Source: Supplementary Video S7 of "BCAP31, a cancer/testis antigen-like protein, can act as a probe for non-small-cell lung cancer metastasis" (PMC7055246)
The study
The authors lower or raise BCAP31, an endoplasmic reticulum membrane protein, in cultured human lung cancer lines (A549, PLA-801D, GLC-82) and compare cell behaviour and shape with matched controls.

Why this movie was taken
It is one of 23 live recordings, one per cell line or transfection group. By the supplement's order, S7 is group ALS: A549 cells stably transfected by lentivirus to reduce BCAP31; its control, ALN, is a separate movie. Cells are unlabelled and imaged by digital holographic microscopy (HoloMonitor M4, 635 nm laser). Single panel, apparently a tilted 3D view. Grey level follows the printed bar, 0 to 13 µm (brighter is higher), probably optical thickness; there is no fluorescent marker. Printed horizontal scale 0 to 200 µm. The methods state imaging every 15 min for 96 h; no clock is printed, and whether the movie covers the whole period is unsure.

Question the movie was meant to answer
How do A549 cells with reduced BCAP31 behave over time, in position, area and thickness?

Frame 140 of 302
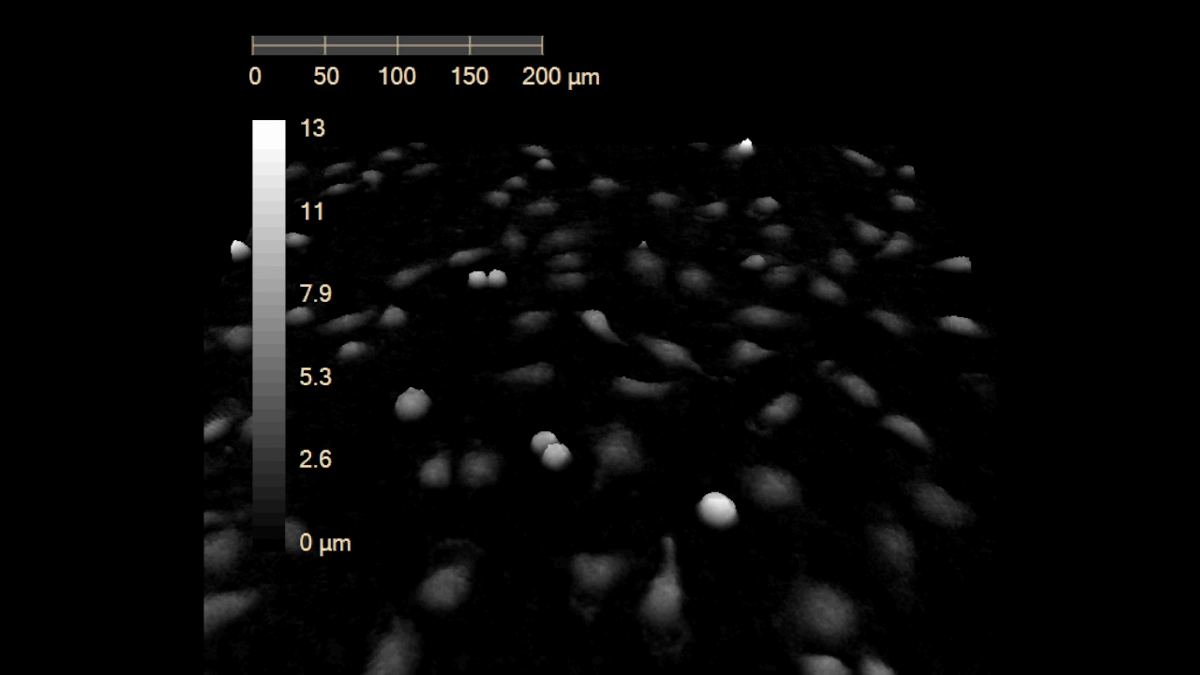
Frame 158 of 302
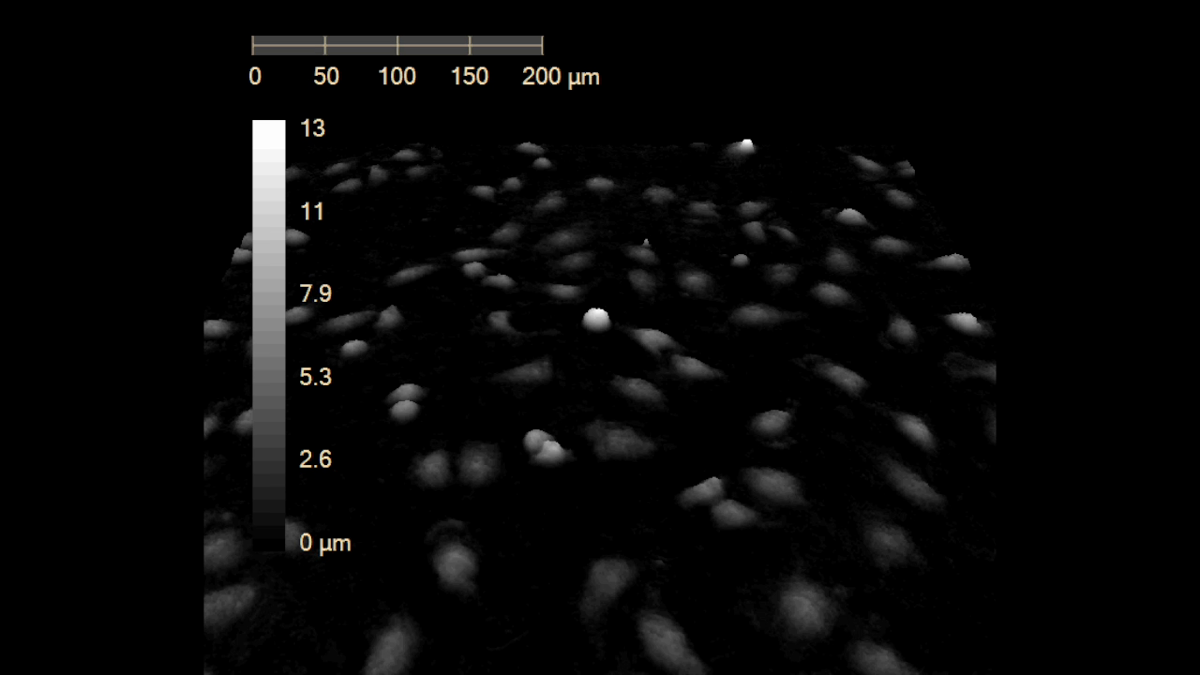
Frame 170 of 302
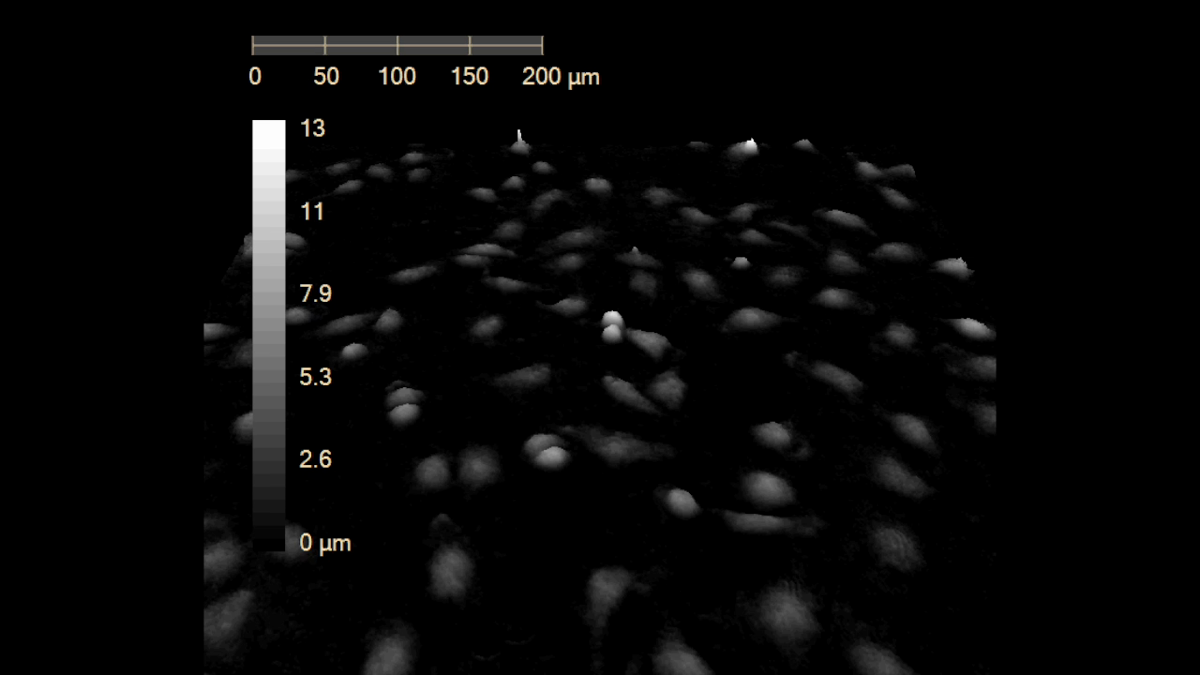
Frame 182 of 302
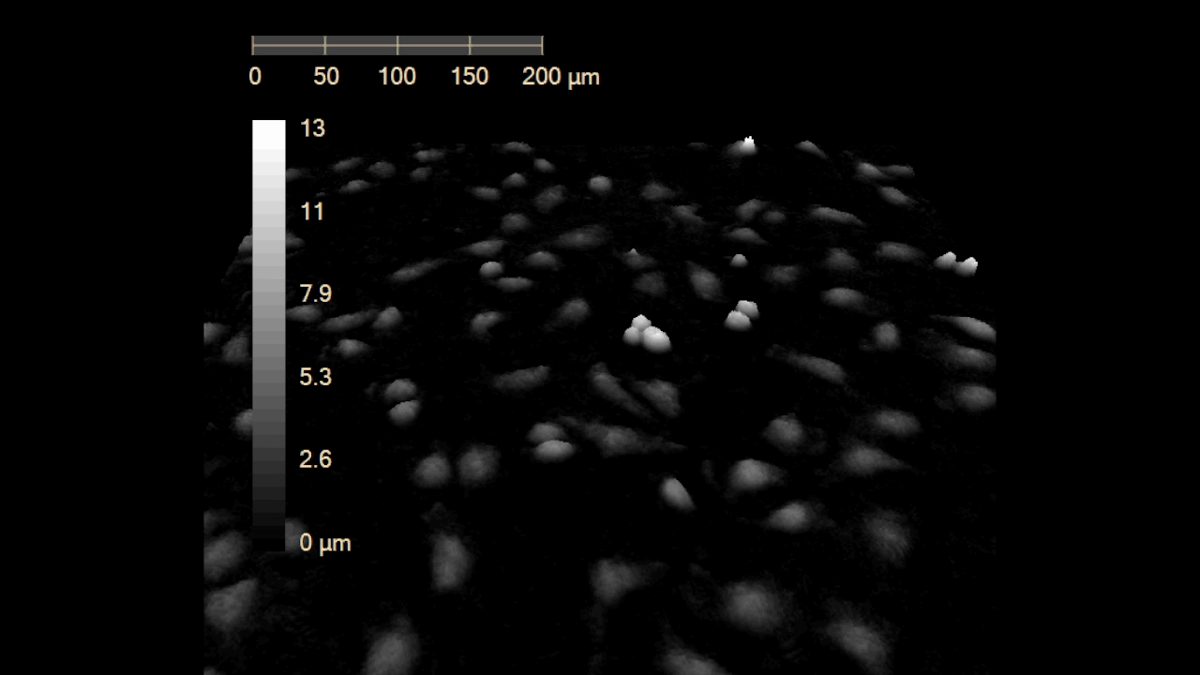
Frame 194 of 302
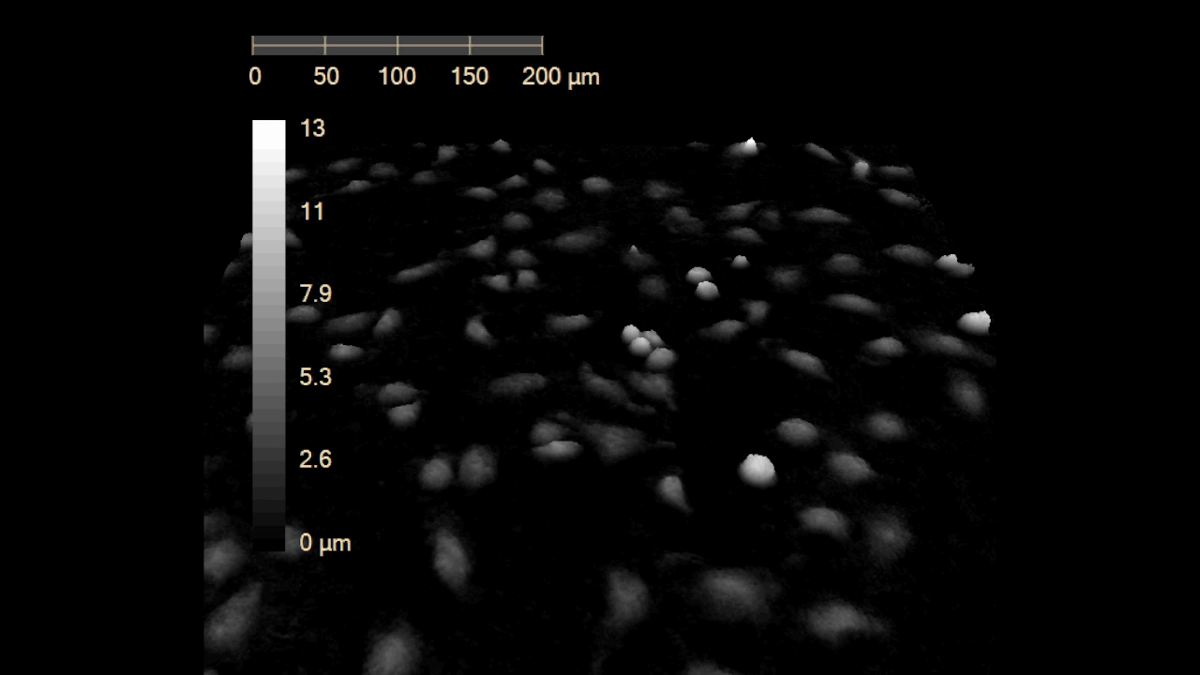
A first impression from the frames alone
Slow-respreading daughter pairs gather around the two quiet mounds. Seen: three of the longest-touching, longest-thick daughter pairs all lie around the two mounds that barely move or divide. Pairs at the front right (140-158), right (272-284) and back left (236-248) lower within a few recorded images. The earlier notes treat slow recovery as lineage or chance variation. Inference: this patch may offer poor adhesion (matrix, local conditions or deposited material), so place could set spreading time. The slow central pair (164-198) shows that the zone, if real, is not sharply bounded. Knockdown level varying between local clones is another explanation.

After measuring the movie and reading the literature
Slow-flattening daughter pairs are not tied to place
After dividing, some lung cancer cell pairs stay round and stuck together far longer than others, but in this one field quick pairs form right beside slow ones, so we find no sign that the spot on the dish sets the pace.

When a cultured cell divides it rounds up, splits, and the daughters flatten again. The first reader saw three pairs around two motionless cells stay round and touching unusually long, and proposed a poorly adhesive patch. Adhesion, matrix and BCAP31 are not imaged, so no cause can be tested here; position can.

The file holds 52 displayed images, so times are in images. I scored 24 divisions by how long both daughters took to fall to about 5 µm. The three named pairs are slow, 11, 7 and 5 against a median of 3, and are 3 of the 5 closest-lying pairs of 19 measurable. The two mounds are quiet, 1.7 against about 3.5 µm per image.

The link to place is not supported. Of 6 slow pairs, 3 lie outside the patch (6, 8, 9 images), including the front-right pair offered as fast: it separates early, but one daughter stays thick. Of 6 patch pairs, 3 are quick; one formed 28 µm from the slowest pair and took 2 images, another 54 µm from the forward pair took 1, judged from its only visible daughter. Patch against rest gives p=0.39 and a scan over all zones p=0.36. Autocorrelation is negative. The result holds at five height thresholds (p 0.20-0.45) and for sister separation (p=0.25).

Some measurements lean the other way. Radii of 60-100 µm give uncorrected p=0.03-0.05. Cells in the patch have smaller segmented area, though equal height and motility. Counting one doubtful early pair gives p=0.07. A 2.5-fold delay would be found 93% of the time, a 1.6-fold delay 60%, so a weak effect stays possible.

Slowness is not special to the knockdown: 7 of 11 scored divisions in parental A549 and 1 of 9 in the matched control are slow, against 6 of 24 here. A549 shows no clustering either, although two slow pairs there lay 26 µm apart.

The best reading is ordinary variation between cells, an inference. Thicker mothers may give slower daughters (rho 0.51, n=20), but this weakens to 0.37 without two pairs.

The paper shows pooled area, thickness, irregularity and migration, not respreading times or maps. The nearest paper I opened, PMC7614879, already times daughter respreading and finds it adhesion-guided and sometimes unequal between sisters. What remains new is only a negative test of position; I would not follow it up.

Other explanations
1. Poorly adhesive patch (first reader): about 10%. For: three slow pairs within about 67 µm of the mounds; p=0.03-0.05 at chosen radii; smaller segmented area; a fourth possible slow pair (split frame 20, settling 57 µm away) would move Fisher p from 0.14 to 0.07, but frames 26-43 are degraded and its identity is uncertain. Against: 3 of 6 patch pairs quick, scan p=0.36, negative Moran's I, unaltered height and motility. Needed test: staining matrix in the same dish; cannot be run here.
2. Knockdown level varying between local clones: about 5%. For: nothing measured. Against: slow pairs in 7 of 11 A549 and 1 of 9 ALN divisions. Needed test: BCAP31 staining; cannot be run here.
3. Sister cohesion, crowding or contact with a quiet neighbour: about 12%. For: slow pairs are also the closest-lying, which may be cause or consequence. Against: the T=2 pair lies against the daughters of the T=11 pair and still spreads. Density was not measured.
4. Display artefact (tilt, height shading, one cell hiding another): about 3% as the whole cause. T=11 and T=2 pairs lie at similar depth; result is the same at five height thresholds.

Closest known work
Nearest: PMC7614879 (passages opened). Bright-field timing of post-mitotic respreading in MCF10A; Ras speeds respreading and makes sisters unequal (37% of divisions with area ratio of 2 or more; 97.5% of controls below 2), and adhesion and the mother's footprint guide respreading. Same: respreading measured per division, variable, unequal between sisters. Different: other cell type, no test of place in the dish.
PMC10104879 (passages opened): mitotic cells weaken matrix adhesion and strengthen adhesion to neighbours; daughters adhere to each other before spreading. Same: touching round daughters. Different: adhesion force measurements, no spatial map.
PMC10165398 (opening only): partial adhesion loss makes interphase cells round; possibly relevant to the gradually rounding mother.
One search found nothing on BCAP31 and respreading. What is left as new: no positive finding, only a negative test of position in one field.

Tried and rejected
Moran's I at three lengths, nearest-neighbour similarity (p=0.89), distance to mounds (rho -0.17, p=0.43), zone tests at five radii, free-zone scan, planted-effect power, five height thresholds with the uncorrected tracker, sister separation, interphase height, area and step, S1 autocorrelation, and knockdown against control and parental T. None supports a slow zone except uncorrected p=0.03-0.05 at radii 60-100 µm and smaller segmented area. The split-frame-20 pair was left out (degraded frames 26-43), with a sensitivity test. Edge pairs with a daughter off-screen are weak or skipped; two late pairs censored. S3 and the other movies were not opened.

